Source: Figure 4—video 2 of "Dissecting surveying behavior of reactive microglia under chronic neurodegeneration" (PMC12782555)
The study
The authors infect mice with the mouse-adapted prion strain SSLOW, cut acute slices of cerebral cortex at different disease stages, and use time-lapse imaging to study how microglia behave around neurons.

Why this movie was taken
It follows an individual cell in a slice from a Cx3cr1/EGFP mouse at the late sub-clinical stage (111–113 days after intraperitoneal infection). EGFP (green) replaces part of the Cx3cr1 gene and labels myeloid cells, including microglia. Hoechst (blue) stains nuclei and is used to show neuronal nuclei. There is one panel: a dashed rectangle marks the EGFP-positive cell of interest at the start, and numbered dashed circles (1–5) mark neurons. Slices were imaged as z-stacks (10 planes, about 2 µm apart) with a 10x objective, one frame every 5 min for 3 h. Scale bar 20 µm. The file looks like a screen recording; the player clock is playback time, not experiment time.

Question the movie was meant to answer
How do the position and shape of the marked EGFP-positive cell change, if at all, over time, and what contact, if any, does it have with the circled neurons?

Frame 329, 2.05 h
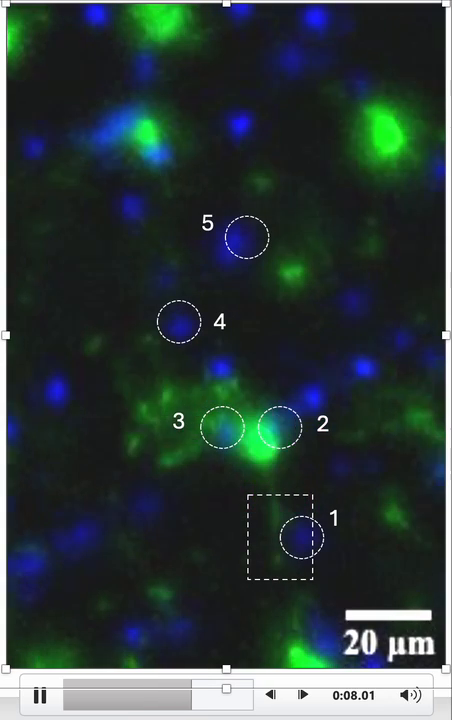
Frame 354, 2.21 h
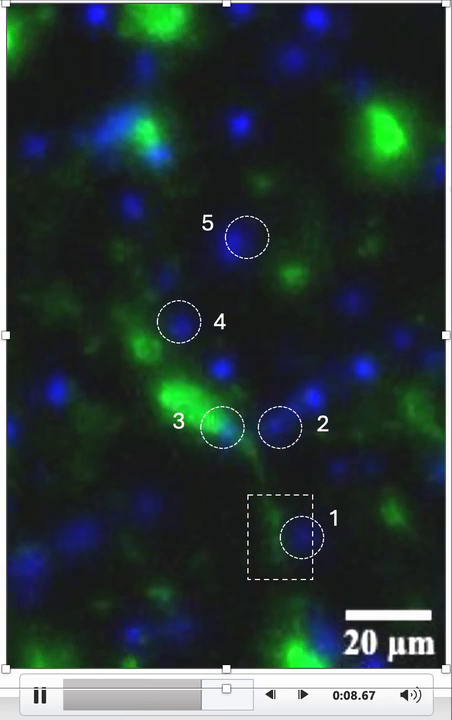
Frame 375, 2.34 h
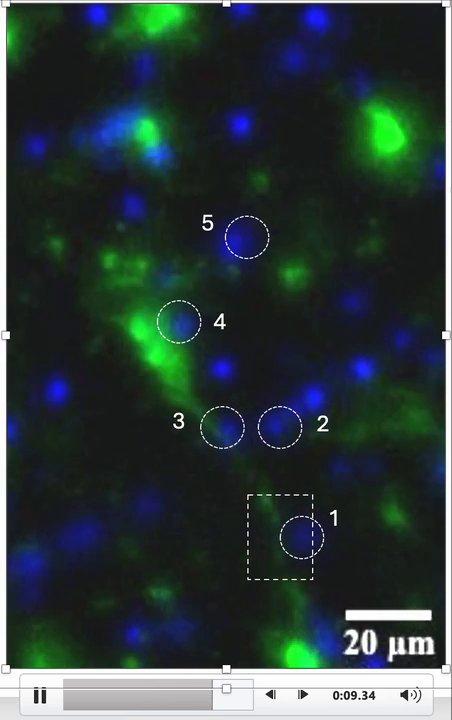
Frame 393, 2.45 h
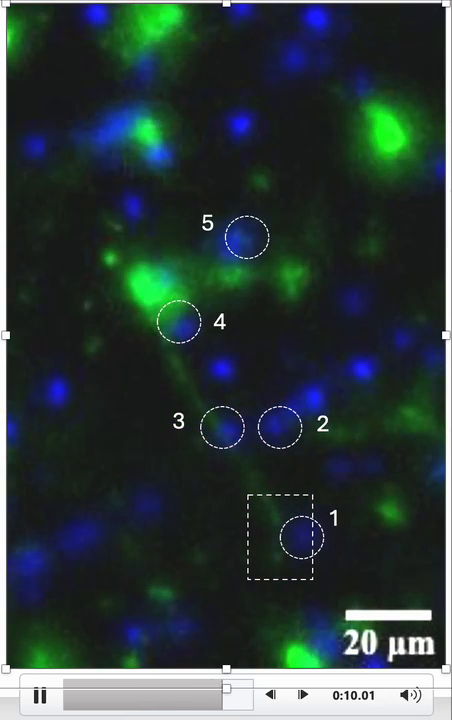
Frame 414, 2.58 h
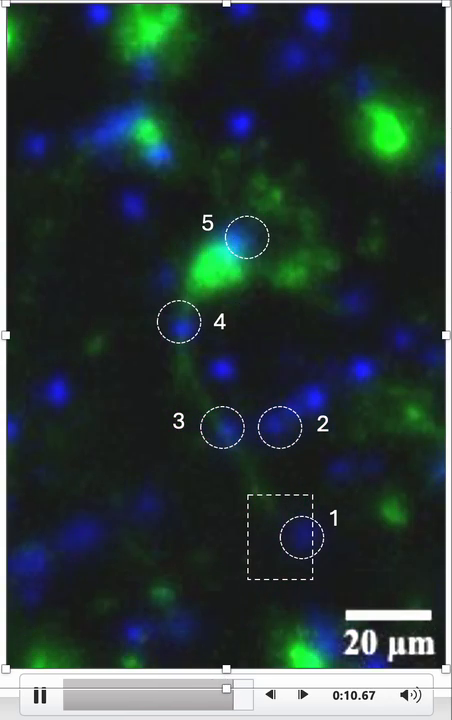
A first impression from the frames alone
The fan offers several branches and the soma follows one of them around corners. Frames: three times the cell extends several EGFP-positive branches: beyond neuron 3 (2.05 h), beyond neuron 4 (2.34 h) and around neuron 5 (2.58-2.74 h). Most then disappear. The soma moves to where the neuron 4-side bulb was, and later along the sideways branch instead of the leading spots beyond neuron 4, a sharp turn. Branch competition is known in other cells crossing obstacles. Inference: it may set this cell's route here, with the soma following the branch that keeps adhesion or receives most cytoplasm.

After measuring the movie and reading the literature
Cell body follows one of several extended arms
A brain immune cell crossing a slice of prion-infected cortex puts out several arms at once and its body then moves along one of them; the paper already describes this, and the movie cannot tell whether the arms choose the route or the next neuron does.

Microglia in diseased cortex can leave their territory and travel between neurons. The question is whether this cell tries several routes and lets its branches decide between them.

First, what went against that idea. Once past neuron 3, the cell's heading over the next 10 min is predicted as well by the direction of neuron 5 (11 degrees off, 6 steps) as by the nearest branch (12), and better than by the strongest branch (22). Over 5 min the strongest branch beats going straight on in only 7 of 12 steps. The branch-led case rests mainly on one turn. Ablation, 3D and centrosome tests cannot be made with these files.

The observation itself holds. The recording contains 37 real time points without drift or refocus. The cell branches three times. At neuron 3 the left branches fade and the soma moves to the site of a bright bulb on the upper-left branch. At neuron 4 branches lead onward while a new one grows sideways. At 145 min the onward sector held about 18 times more EGFP; by 155 min the balance had reversed; by 160 min the onward branch was gone and the soma had turned about 70 degrees. At neuron 5 several branches are still growing at the end. So a winner and a lost rival are seen in 2 of 3 episodes.

Two corrections follow. The side branch ends at a green spot present from the first frame, so its tip is not all new membrane. And the branch holding most cytoplasm won in 1 of 2 resolved choices, so that rule is not supported. Adhesion was not measured.

By eye the pattern recurs in 3 of 4 other infected movies. Tracking in video 4 agrees in one cell and disagrees in the other, where tracking was poor. In the non-infected movie, 7 of 8 cells moved less than 8 um in 3 h after drift correction, against 72 um here.

The paper already states that processes extend in several directions, somas move along some and others retract, citing videos 1-4, and proposes selection among neuronal targets. Figure 4c shows this cell but skips 2:35; Figure 3 has no branch measurement. Winner and loser protrusions are known in dendritic cells and one-branch selection in zebrafish microglia. What remains is the timing of one turn in one cell: seen, but with its cause untested.

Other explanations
1. Target-led: a cue from neuron 5 (or its surroundings) steers both branch and soma. For: the 10-min bearing result above, equal to or better than the branches. Against: the branch at 155 min ran toward the older spot, and the bearing misses by 42-53 degrees at 145-150 min at the 5-min range. Neuron 5 was chosen knowing where the cell ended, which flatters this rival. About 0.45 as main driver; not excluded.
2. Persistence: branches lie ahead because the cell is already heading there. For: outside the turn it predicts 5-min steps nearly as well. Against: misses the turn by 67 degrees at 5 min. 0.1 as a full account.
3. Lost branches left focus. The movie is a flat rendering of 10 planes at 2 um spacing with a 10x objective, so depth is unseen. Against: steady nuclei, and loss complete within one 5-min step as the soma turns. 0.1.
4. Sideways branch belongs to another cell. For: its distal spot predates the event. Against: the proximal zone was at baseline until 140 min and filled before the soma entered. 0.1 for the proximal part.
5. Path of least resistance in the tissue. Untestable here; overlaps with the others.

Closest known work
Nearest: PMC12782555 (source, opened). Same behaviour stated in words for a set of movies including this one; it has no branch timing.
PMC7265309 (Kopf 2020, opened): dendritic cells at channel junctions extend into both arms, retract a 'loser protrusion' and pass along the 'winner', the microtubule organizing centre prescribing the path. Same pattern; different cell, artificial channels, mechanism measured.
PMC9674339 (Moller 2022, opened): zebrafish microglia select one branch at a time, correlated with centrosome entry. Same cell family; the outcome is engulfment, not soma travel.
PMC13365027 (same group, aged mice, opened): some aged microglia become mobile; says prion-infected P2Y12-deficient cells remain mobile, which weakens the reader's P2Y12 test. No branch-choice result in the passages read.
PMC12157537 (preprint) and PMC7642122 (interneuron leading-process branching): search abstracts only.
Left as new: the timing of one turn in one cell.

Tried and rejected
Early background (acquisitions 2-17) left part of the brightening spot in the sideways lobe; repeated with acquisitions 14-23. The crossover stayed; strongest-branch error went from 15-18 to 11-16 degrees at 5 min and from 21-24 to 16-22 at 10 min.
Comparison with a random heading (about 80 degrees) dropped: branches nearly all lie ahead of a moving cell.
Lead times of 45-55 min for the 120-130 min sites dropped: the threshold was already met at the first acquisition checked.
Video 4 upper cell (strongest 51, straight on 47 degrees): the cell forms a ring and the tracker slides round it, so it is reported as against, not hidden.
Non-infected control: raw displacement 7-16 um was mostly shared drift of about 5 and 4 um; corrected, 8 cells moved 1.3-13.7 um, 7 of 8 under 8 um, with the 13.7 not checked for a tracker jump. Branch choice itself was not scored there.
Fig 5 video 3 and Fig 4 video 3 were inspected, not tracked.

